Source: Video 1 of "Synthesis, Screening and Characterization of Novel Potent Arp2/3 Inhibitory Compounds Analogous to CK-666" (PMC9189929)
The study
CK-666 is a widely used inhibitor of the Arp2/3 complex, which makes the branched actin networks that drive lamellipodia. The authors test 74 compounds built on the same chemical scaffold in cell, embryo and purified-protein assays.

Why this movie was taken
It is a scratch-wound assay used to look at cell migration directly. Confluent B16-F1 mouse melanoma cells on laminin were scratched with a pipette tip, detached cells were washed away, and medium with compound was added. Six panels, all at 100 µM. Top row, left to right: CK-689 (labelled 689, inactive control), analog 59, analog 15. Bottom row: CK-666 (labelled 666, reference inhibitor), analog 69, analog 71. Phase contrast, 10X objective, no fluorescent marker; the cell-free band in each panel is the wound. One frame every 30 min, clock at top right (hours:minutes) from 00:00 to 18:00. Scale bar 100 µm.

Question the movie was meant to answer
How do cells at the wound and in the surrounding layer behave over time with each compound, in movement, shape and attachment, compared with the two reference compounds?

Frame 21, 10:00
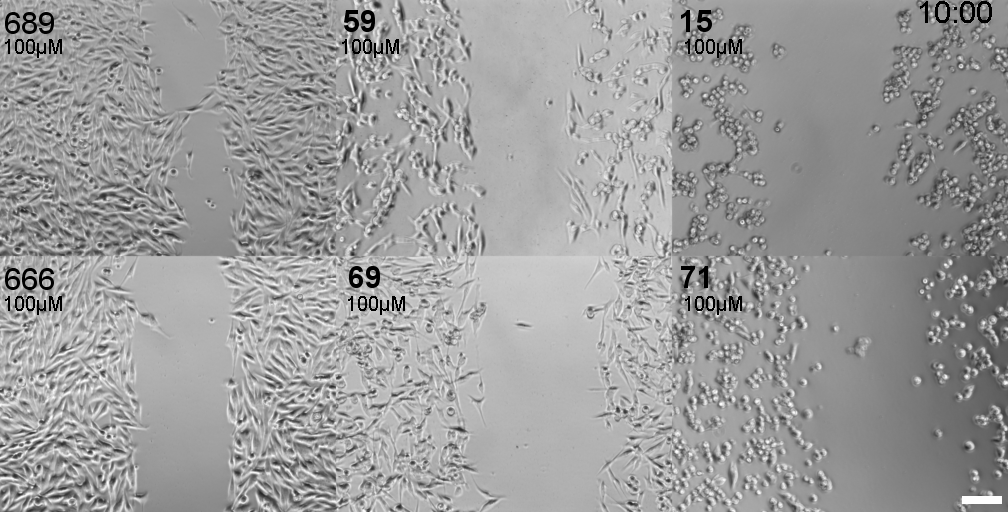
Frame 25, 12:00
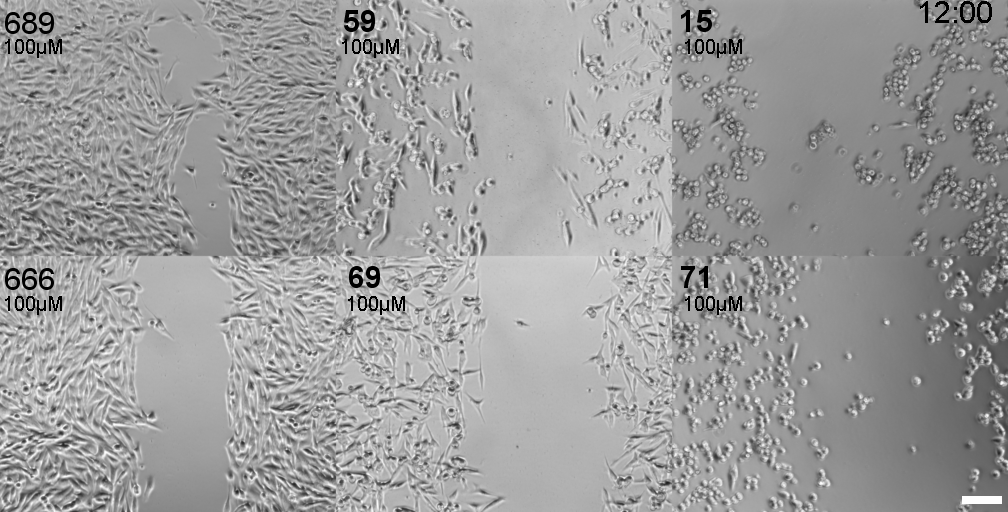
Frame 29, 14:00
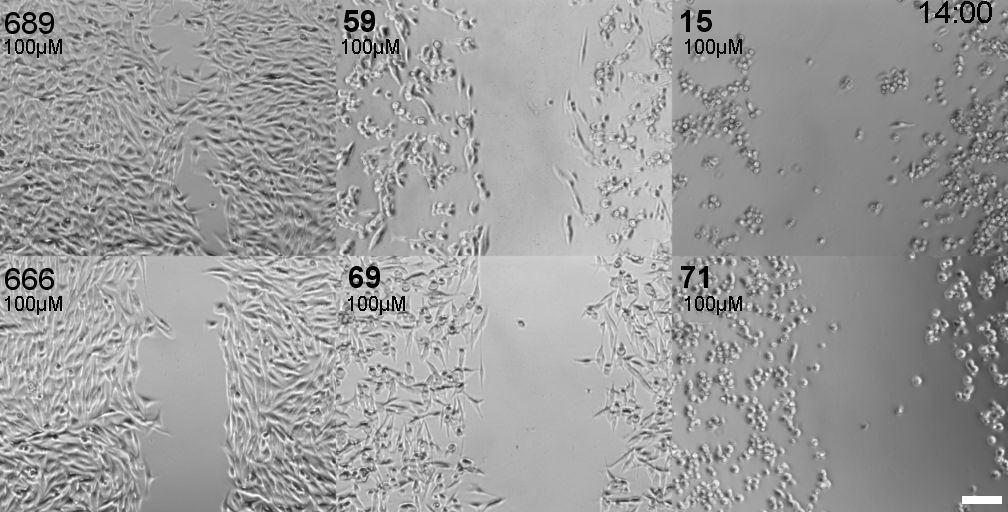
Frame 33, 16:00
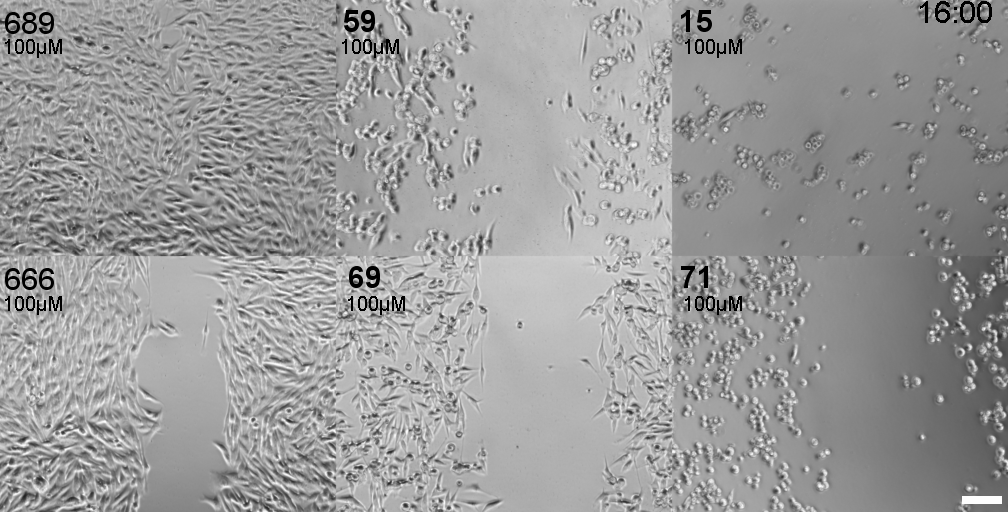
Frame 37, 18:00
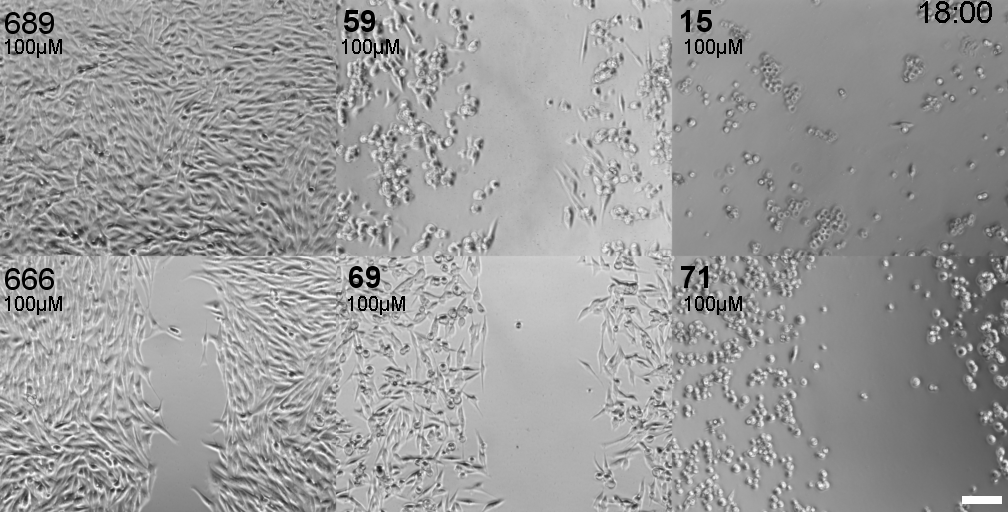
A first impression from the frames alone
One spindle keeps its elongated shape and place for about 10 hours among rounded neighbours, in a layer that seems stopped rather than dissolving. Seen: from about 08:30 to 18:00 a single elongated cell at the left margin lies at nearly the same position, length and angle while its neighbours are round. Clusters on the opposite margin also keep recognisable outlines, and the lone round cell in the wound, which had crawled there by 03:00 and rounded by 04:30, stays until 18:00. Only loose cells move. The notes cover the lone round cell but not this spindle. Established: living B16-F1 cells on laminin normally change shape within minutes to hours. Inference: after about 04:30, 71 may stop actin turnover, energy supply or life itself while leaving existing adhesions in place. The spindle would then be a cell arrested before it rounded. It could also be a resistant, slow cell.

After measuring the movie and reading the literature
A motionless elongated cell in a poisoned layer
In 100 µM of analog 71, one elongated melanoma cell of nine followed shortened and then kept its place and shape for about nine hours, while much of the layer became unusually still and most other elongated cells rounded up or were lost, which fits poisoning although no test for cell death was made.

No test of life, energy or actin can be run on this phase-contrast movie, so why cells stop is untested.

What is seen: in 100 µM analog 71 an elongated cell at the left wound edge stays put, as the first reader said, with corrections. At 04:00-07:00 it was a long, thin, curved cell; it pulled its ends in and by about 09:30 was a spindle roughly 50 µm long. From there to 18:00 place, length and angle barely change: median match 0.96, net shift about 3 µm. It is the same cell, no frames repeat, drift is about one pixel.

It is an exception in shape. Of nine elongated cells marked by hand in the left layer at 09:30, one clearly kept its form to the end, one is ambiguous, and seven rounded, shrank or were lost. An automatic count failed, missing the spindle. It is not an exception in stillness: two round cells were as still, and 15.5% of patches in 71 held their look over 7.5 h against 0-1.6% in other panels. Stillness grew over hours (4-h match 0.30 to 0.61). At 25 µM in the only other movie, 71 was again stillest, 7.1%, but without a clear spindle that held.

So the layer is both stopping and slowly dissolving: covered area falls from 0.50 to 0.38. A clean stop at 04:30 is wrong, because cells went on contracting to about 15:30.

The simplest explanation is general toxicity. The paper gives about 56% MTS signal for 71 after 4 h (Fig 2C), rounding and detachment, and embryo toxicity at 5 µM. Its in vitro IC50 of 539 µM makes a pure Arp2/3 effect doubtful, though 71 strongly reduces lamellipodia in cells. One measurement cuts the other way: 69 lowers MTS as much but its layer keeps moving, so that assay alone does not predict stillness. A quiet living cell remains possible, since one CK-666 cell held an elongated outline about 7 h.

The source plots the stalled wound at 25 µM and states rounding, detachment and toxicity. It does not mention the spindle or that remaining cells go still. PMC10165398 describes retraction and rounding after adhesion loss, not this intermediate. This is an ordinary toxic response with one unusual cell. Its use is a caution: an open wound with 71 need not mean a specific block of migration.

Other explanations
1) Living but slow or resistant cell, about 18%. For: the CK-666 cell that stayed elongated about 7 h. Against: no extension and jitter no larger than stationary round cells for 9 h; only two round cells were used as reference.
2) Layer-wide freezing of actin turnover in living cells, adhesions kept, about 5%. Against: 7 of 9 elongated cells changed after frame 20.
3) Energy failure: a form of toxicity, not separable here.
4) Cell fragment or retraction remnant on laminin, about 7%. For: forms by retraction of a thin cell. Against: about 50 µm long with cell-like contrast; no nuclear marker to settle it.
5) Cell replacement, duplicated frames or drift: excluded.

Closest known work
Nearest opened: PMC9189929 (source), same movie and cells; reports rounding, detachment, reduced MTS and stalled wound. Left as new: only the description that remaining 71 cells become still, and one spindle.
PMC10165398 (opened in passages): interphase cells losing adhesion retract and round; same path, but enzyme-driven and no arrested spindle.
PMC7991799 (opened in passages): scratch assays with motility-impeding (microtubule) drugs; a method relative, and the passages read show no arrested spindle.
PMC11625328 and PMC11316031 (listing only): microfilament-independent effect of CK-666 on ferroptosis; iso-complex specificity. No toxicity of 71.
Seven searches of titles and abstracts found no paper on a spindle arrested among rounded cells; that is weak evidence of absence.

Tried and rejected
Duplicate frames, drift, identity swap: excluded. Spindle as uniquely still: rejected, round cells equally still. Spindle persistence as typical of 71: rejected, 1 of 9. Total arrest from 04:30: rejected, median 4-h match only 0.36 at frames 10-18 and neighbours round later. Automatic elongated-cell count: failed, missed the known spindle. Ring speck in Video 2 as jitter reference: failed (0.39). Some Video 2 scores in a check are inflated by background gradient; the CK-666 cell is supported by a check (median 0.94, minimum 0.39) and by images in a check.

